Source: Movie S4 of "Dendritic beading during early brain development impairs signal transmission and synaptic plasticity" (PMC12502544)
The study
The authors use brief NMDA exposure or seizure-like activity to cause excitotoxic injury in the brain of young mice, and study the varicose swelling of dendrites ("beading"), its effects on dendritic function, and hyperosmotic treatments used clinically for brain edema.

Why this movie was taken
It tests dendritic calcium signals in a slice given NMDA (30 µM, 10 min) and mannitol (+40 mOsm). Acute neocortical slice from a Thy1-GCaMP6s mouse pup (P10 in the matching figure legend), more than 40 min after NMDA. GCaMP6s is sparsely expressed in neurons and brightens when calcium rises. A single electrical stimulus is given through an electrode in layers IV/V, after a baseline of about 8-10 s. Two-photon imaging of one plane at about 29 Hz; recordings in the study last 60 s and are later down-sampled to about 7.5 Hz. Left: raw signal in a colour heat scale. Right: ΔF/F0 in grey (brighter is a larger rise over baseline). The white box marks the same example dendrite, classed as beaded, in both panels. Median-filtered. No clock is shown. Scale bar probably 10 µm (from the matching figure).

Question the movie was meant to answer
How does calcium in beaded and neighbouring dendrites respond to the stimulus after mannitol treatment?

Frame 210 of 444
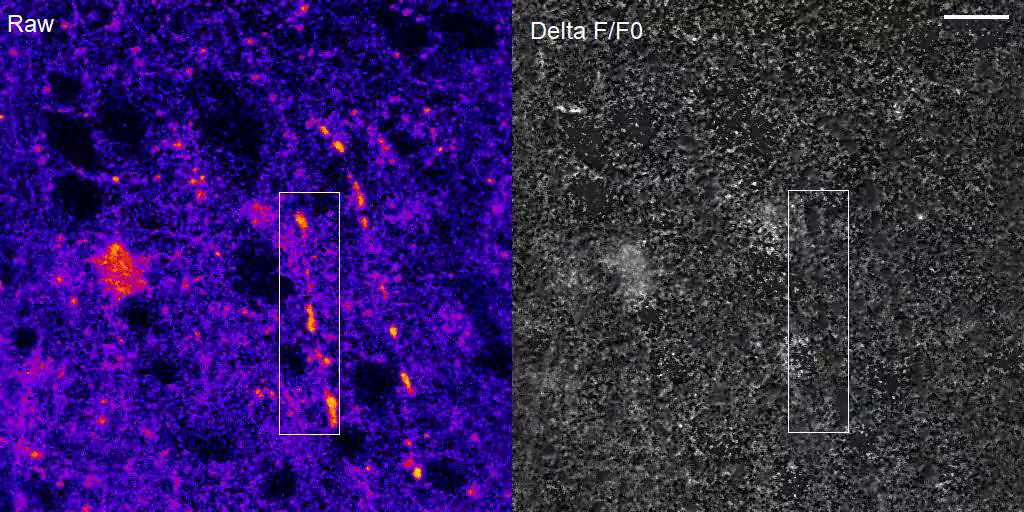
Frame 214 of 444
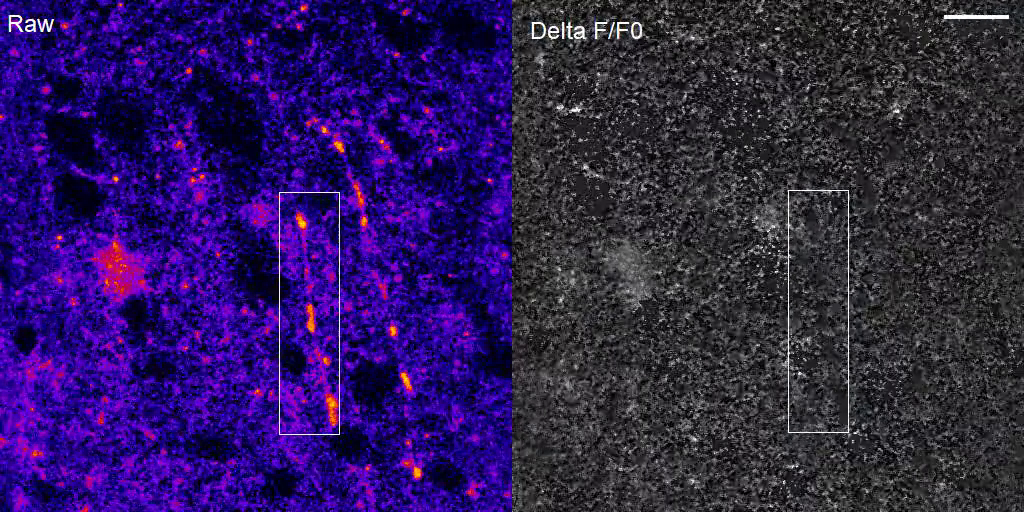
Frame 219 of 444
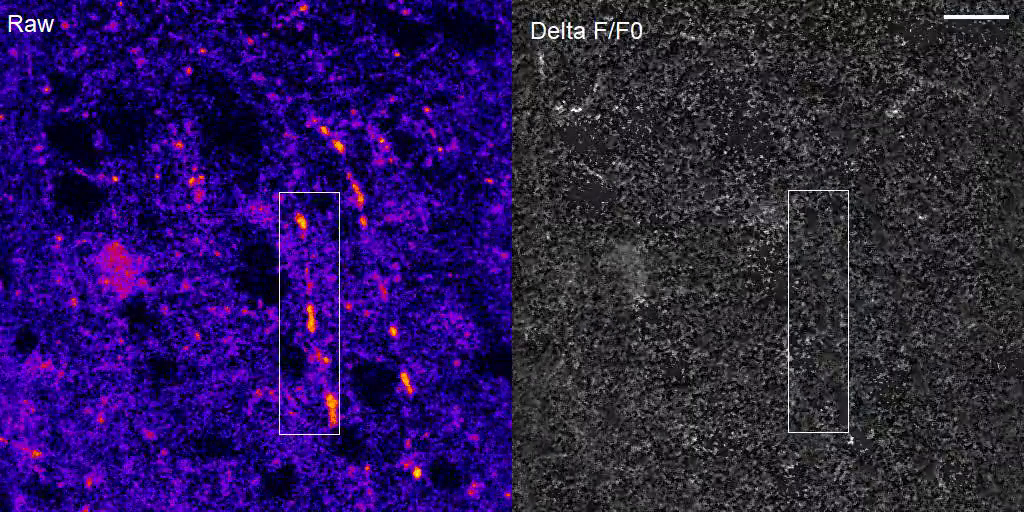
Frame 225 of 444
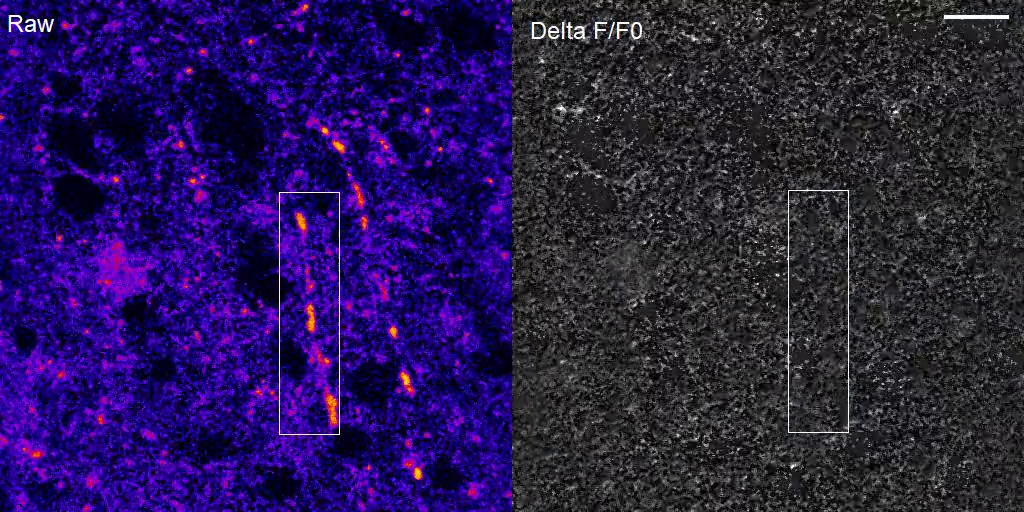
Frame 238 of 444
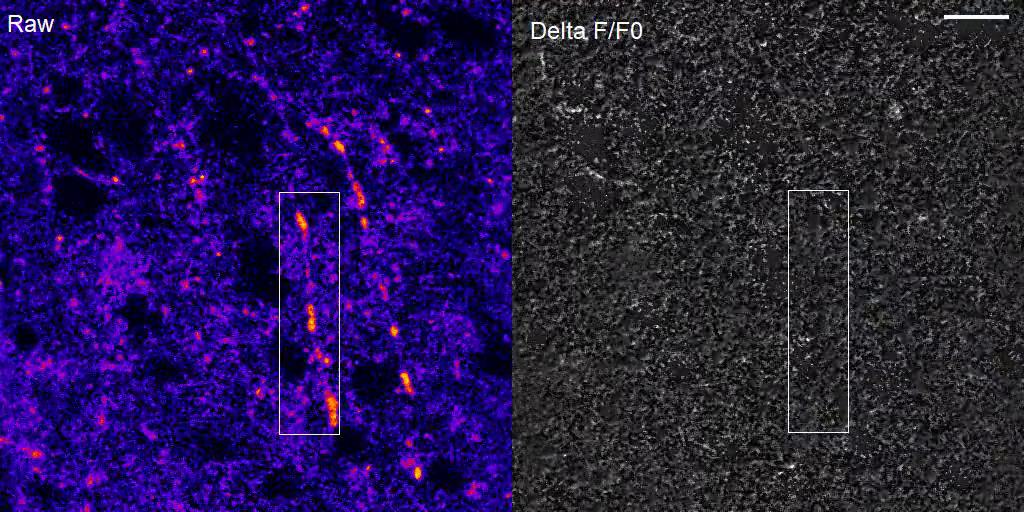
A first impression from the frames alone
A few fine processes keep a raised signal long after somata recover, and one settles at a new level. Seen: delta F/F0 threads around the dark bodies remain after the soma has faded, and the curved one is still detectable in the last frame. The notes measure it at over a quarter of its peak rise. Established: thin neurites normally clear calcium faster than somata, so this is the reverse of the expected order. Inference: impaired extrusion, mitochondrial release, sustained entry, or an early stage of injury in branches that are not yet beaded. A small lasting focus shift is the main rival.

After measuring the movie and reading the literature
A few fine neurites stay lit after stimulation
In one recording of an NMDA-injured, mannitol-treated brain slice, one electrical stimulus left 14 small spots or threads brighter after most of the tissue had recovered; most then faded, but one thread stayed about twice as bright as before until the end.

First, the limits: one movie, one slice, one stimulus, no structural marker, no z information and no uninjured control. What causes the effect cannot be tested here.

A single stimulus lights almost the whole field, which then recovers. All five reference regions (a soma, neuropil, two unbeaded dendrites, an axon bundle) are within 1% of their peak rise above baseline by frames 240-290, about 10-17 s later, and end at zero. Some small structures do not follow. Of 21 objects still bright then, 14 survive local realignment and regression on tissue shift; five are explained by shift, one has an unstable baseline and one is marginal. Most of the 14 fade over the next 20 s. Three keep more than 8 units to the end, but two of these tracked tissue shift before the stimulus, so only the curved thread between two dark cell bodies is a secure plateau. It settles at about a third of its peak rise, roughly twice its resting brightness, for the rest of the movie, and the ΔF/F0 panel agrees.

The reader's observation is therefore right, but its contrast with somata needs correcting. The early fall of the traced threads is faster than the soma's; a slow component is added.

Movement is the main rival. Against it, the brightening pattern does not resemble the drift pattern before or after the stimulus (r 0.02 and -0.03), gains at first far exceed losses, the pre-stimulus null is zero, and the curved thread stays raised when shift is matched. For it, the curved signal correlates with y-shift without realignment (r -0.79 and -0.65), the image changes slightly in a step at the stimulus, late gains and losses are equal, and one process dims and stays dim. I put movement at 20-25% for the curved plateau and about 10% for the fading group.

Seen: stimulus-locked, process-specific residual fluorescence. Inferred: that it is calcium. Untested: failed extrusion, mitochondrial release, continued axonal firing, or a normal trait of some neurites; and any link to beading. Movie S3 shows no clear example, though its display is clipped; S2 cannot test it.

Fig. 8H uses this recording cropped to the boxed dendrite, and its healthy ROIs recover. The paper discusses lasting calcium only in beads, which are bright and silent beforehand. Lasting calcium in injured neurons and long-lasting axonal activity are known; this particular pattern I did not find. It is a modest lead.

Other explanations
1. Focus or lateral shift: about 20-25% for the curved plateau alone, about 10% for the fading group. For: one dimming process, image-correlation step, curved-thread correlation with y-shift of -0.79/-0.65, real late drift. Against: step map does not resemble drift (r 0.02, -0.03), 22 to 1 gains, residual 13.1 at matched shift. Z is unmeasurable; a small local move of one thin process is not excluded. Five of 21 candidates were in fact explained by shift.
2. Neuropil bleed, bleaching or F0 error: about 2%; 5 of 5 reference ROIs return to zero.
3. Slow GCaMP6s alone: about 3%; same indicator recovers elsewhere in the frame.
4. Persistent axonal firing: about 25%. For: thin varicose shape; a shelf that drops near frame 300 in some threads. Against: known barrage firing is in interneurons after hundreds of spikes; no shared fluctuation between threads (mean r about 0); Thy1 lines mainly label projection neurons (established knowledge).
5. Calcium-loaded injured neurons: against, these threads start dim and respond, unlike beads or GCaMP-filled cells.

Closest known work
Nearest opened paper: PMC12502544 (source; opened). Same: lasting high calcium in injured neurites, same slice and indicator. Different: its beads are bright beforehand and do not respond; these threads are dim, respond, then stay up.
PMC11232372 (opened, matched passages): GCaMP-filled injured neurons in neonatal slices with lasting calcium, not joining evoked activity; neurites explicitly not resolved.
PMC3952511 (opened, matched passages): barrage firing outlasting excitation, sometimes for minutes, after hundreds of spikes; electrophysiology, interneurons.
PMC7685170 (opened, matched passages): slow mossy-fibre bouton calcium, tau about 0.5 s for one spike, release for seconds after trains; much shorter.
PMC11816953 (abstract only): plateau-type calcium with strong NMDAR activation; different stimulus.
Recalled only, not retrieved: sustained dendritic calcium after excitatory amino acids in CA1.
LEFT AS NEW: process-specific residuals after one stimulus in slices recovering from NMDA. Ten searches found no report; that is not proof of absence.

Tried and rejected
My first count of 'eight to ten' is replaced by 14 of 21. Five objects, (305,9), (196,183), (313,330), (36,456) and (419,477), fall below 4 units after motion regression; (180,147) has an unstable baseline; (117,181), a varicosity on the curved line, is marginal. Plateaus at (357,303) and (49,363) are downgraded to possible. A delayed rise seen after ring subtraction is not claimed: with the neuropil weight free, immediate and delayed onsets fit alike; an earlier fit failed (NaN). Dark-soma area as a z gauge was unusable. Plateau fluctuation was no larger than before and uncorrelated. Checks were script errors.

